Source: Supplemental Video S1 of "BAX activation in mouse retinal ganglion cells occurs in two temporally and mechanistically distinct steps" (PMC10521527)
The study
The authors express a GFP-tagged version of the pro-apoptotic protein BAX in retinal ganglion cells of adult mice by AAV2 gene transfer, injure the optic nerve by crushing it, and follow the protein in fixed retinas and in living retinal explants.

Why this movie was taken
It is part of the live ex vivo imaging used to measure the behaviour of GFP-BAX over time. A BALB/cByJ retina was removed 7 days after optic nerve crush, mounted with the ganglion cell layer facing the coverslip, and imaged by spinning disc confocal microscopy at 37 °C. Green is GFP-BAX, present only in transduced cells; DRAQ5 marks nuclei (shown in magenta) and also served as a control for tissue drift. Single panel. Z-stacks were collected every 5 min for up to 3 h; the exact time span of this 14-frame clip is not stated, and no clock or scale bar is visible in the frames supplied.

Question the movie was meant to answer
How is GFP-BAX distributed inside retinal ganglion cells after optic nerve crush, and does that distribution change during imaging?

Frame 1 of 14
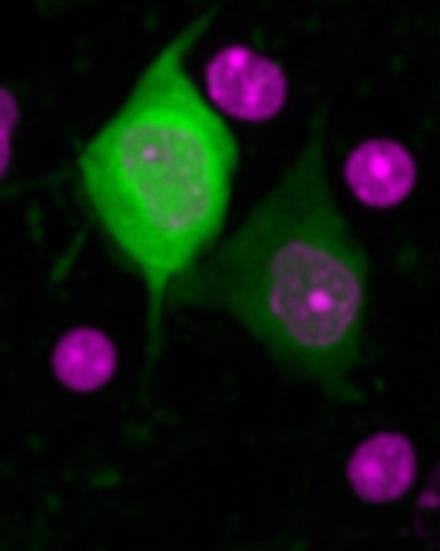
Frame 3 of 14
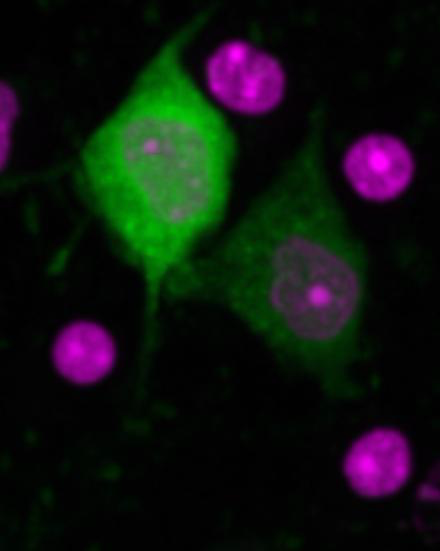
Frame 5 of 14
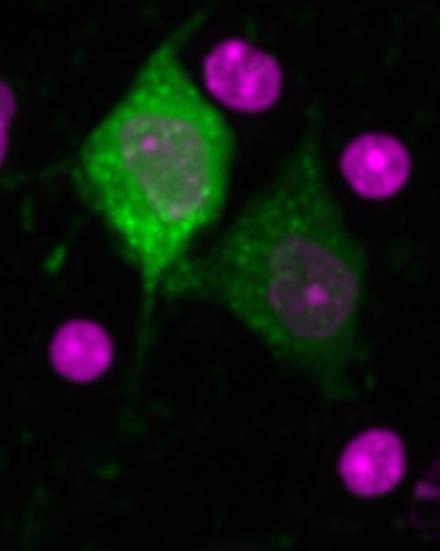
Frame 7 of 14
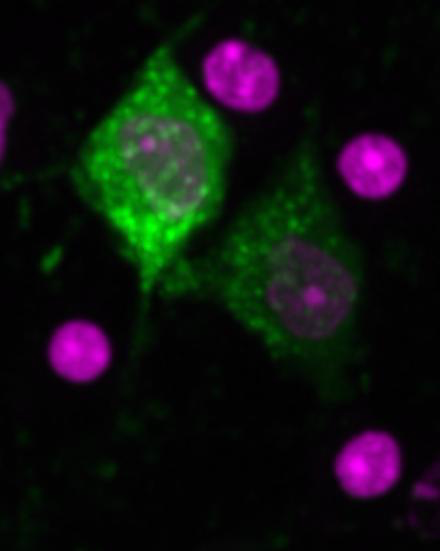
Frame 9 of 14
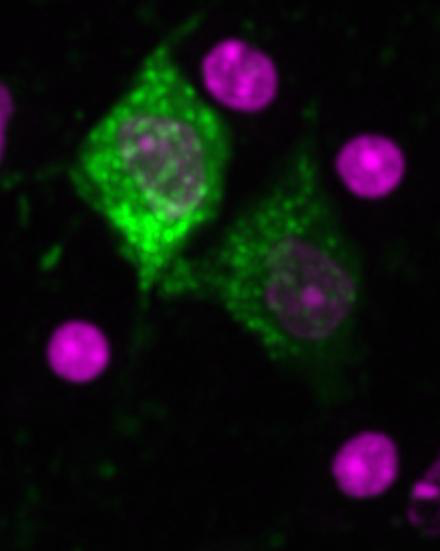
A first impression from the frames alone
DRAQ5 signal falls in one neuron while its BAX clusters. Seen: the fainter cell's nuclear DRAQ5 drops strongly, mostly by about frame 6, while the brighter neuron's and the neighbours' do not fall. The nucleus stays large, with a sharp chromocentre. Known: apoptotic condensation would be expected to raise DNA dye density, so this is the opposite sign. Inference: early chromatin change, altered dye access or efflux, or a cell-specific loss of bound dye. Since the brighter neuron clusters BAX without it, the drop is not a necessary part of clustering.

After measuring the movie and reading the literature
DNA dye fades in some BAX-clustering neurons
In two of three injured retinal neurons measured while the death protein BAX gathered into spots, the DNA dye in the nucleus faded by about half or more, and in the one neuron where BAX later dispersed the dye signal came back; why is not known.

The cause is untested: no z-stacks, second nuclear marker, potential or permeability readout, or non-translocating RGC movie is available. What is seen is a dye change in 2 of 3 measured translocating RGCs (2 of 4 counting Fig. 3A by eye), and recovery in 1 of 1 retrotranslocating cell.

In Video S1 two GFP-BAX ganglion cells, seven days after optic nerve crush, move BAX from diffuse to punctate over the same frames. Their nuclei part ways. In the fainter cell DRAQ5 falls to 0.47 (median) or 0.50 (integrated), mostly by frame 6; in the brighter it ends at 1.30 after a small dip. GFP-negative neighbours hold or raise their core signal, though two lose 11-13% of integrated signal as they shrink. The observation is confirmed.

It does not look like lost focus. The faint nucleus keeps its area, edge width and texture, and chromocentre and nucleoplasm dim equally. Global scaling cannot dim one nucleus beside a brightening one.

In Video S2 the ganglion cell gathers BAX and then releases it. Its DRAQ5 drops to about 0.4 and returns to its starting level, so bleaching or DNA loss is not the whole story. This case is softer: the field drifts and changes focus, grey values are low, texture correlation falls to 0.82-0.90, nuclear GFP also falls and rises, one GFP-negative nucleus dims to 0.69, and DRAQ5 dips a second time while BAX disperses.

The chromatin reading is the weaker part of the original interpretation. Known crush-induced chromatin changes take days and go toward condensation. Uniform dimming with unchanged pattern, and reversal, fit fewer dye molecules better: DRAQ5 is described as not brightening on DNA and was loaded once. Uptake of another cationic DNA dye is suppressed by depolarisation; that this applies here is inference. That the drop is not required for clustering is supported by one measured cell, and by eye in Fig. 3A.

The paper uses DRAQ5 as a nuclear and drift marker and calls labelling stable for 3-4 h. Fig. 4A visibly contains the dimming and return, unmentioned. Ten searches of openly licensed papers found no report of reversible nuclear dye loss with BAX translocation. It is a lead from two cells: real in S1's pixels, reversible in one softer case, unresolved in mechanism.

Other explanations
1. Focus, z-range or optical attenuation (about 20%). For: S2 drifts and changes focus (a right-hand nucleus brightens several-fold); S2 nuclear texture correlation with frame 1 falls to 0.82-0.90; nuclear GFP in S2 also fell and rose (112 to 85 to 124 to 98), though translocation itself would empty the nucleus of GFP. Against: S1 area, edge and texture stay fixed; S2 chromocentre separation stays 42-47 px and cytoplasmic GFP rises.
2. Early chromatin change (about 15%). For: HDAC3-dependent chromatin change is known in crushed RGCs. Against: it runs over days and toward condensation; here pattern is kept, chromocentre and nucleoplasm fall equally, and S2 recovers within the clip.
3. Light damage or dye toxicity selective to stressed cells (about 13%). Bleaching alone fails: neighbours hold, S2 recovers. Light- or dye-induced permeability is untested.
4. Display scaling, filtering or codec (about 5%). Global scaling cannot dim one nucleus beside a brightening one. S2 values are low (13-31 of 255), so its percentages are soft.
5. Dye drift unrelated to BAX (about 2%, not well constrained). In S2 a GFP-negative pale nucleus fell to about 0.69x while shrinking, so dimming is not exclusive to BAX-transduced cells.

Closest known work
Nearest opened: PMC10521527 (source; full live Methods and passages). Same cells, BAX translocation and retrotranslocation; left as new: the nuclear dye falling in 2 of 3 measured cells and recovering in 1.
PMC7948979 (opened, passages): Hoechst 33258 uptake in cervical cancer cells depends on KCa3.1 and is suppressed by depolarisation. Same idea of a cationic DNA dye tracking cell electrical state; differs in dye, cells, uptake instead of loss, no BAX. Hyperpolarisation alone gave only modest uptake.
PMC6339324 (opened, passages): DRAQ5 lacks enhancement on DNA and leaks into cytosol; no dying cells.
PMC2886060, PMC4190472 (opened, passages): histone deacetylation and heterochromatin in RGCs after crush over days; fixed tissue, toward condensation.
PMC3599614 (opened, passages): Hoechst and SYTO 13 in staurosporine-treated neurons; nuclei shrink, no reversible dimming in the passages read.
PMC5589231 (opened; no match for DRAQ5, Hoechst, nuclear or membrane potential): BAX kinetics in cell lines.
PMC5020405, PMC3594749 (not opened, search result only): BAX retrotranslocation.

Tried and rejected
First segmentation was unstable for the faint nucleus (area 2170-6199 px) and replaced by the stable one in a check. Bleaching, display scaling, GFP bleed-through and saturation rejected as sole causes. 'DRAQ5 leads BAX' rejected: 0.6 frame in S1, about 1 frame in S2, not resolvable in two cells. 'All translocating RGCs dim' rejected: bright S1 cell rises, Fig. 3A shows none by eye. 'Only GFP cells dim' rejected: one GFP-negative S2 nucleus fell. Perfect mirror with BAX in S2 rejected: DRAQ5 dips again around frames 17-21 as BAX disperses. Nuclear area was not reliably measured in S2, so 'no shrinkage' is claimed for S1 only. Fig. 3A was not measured in pixels.

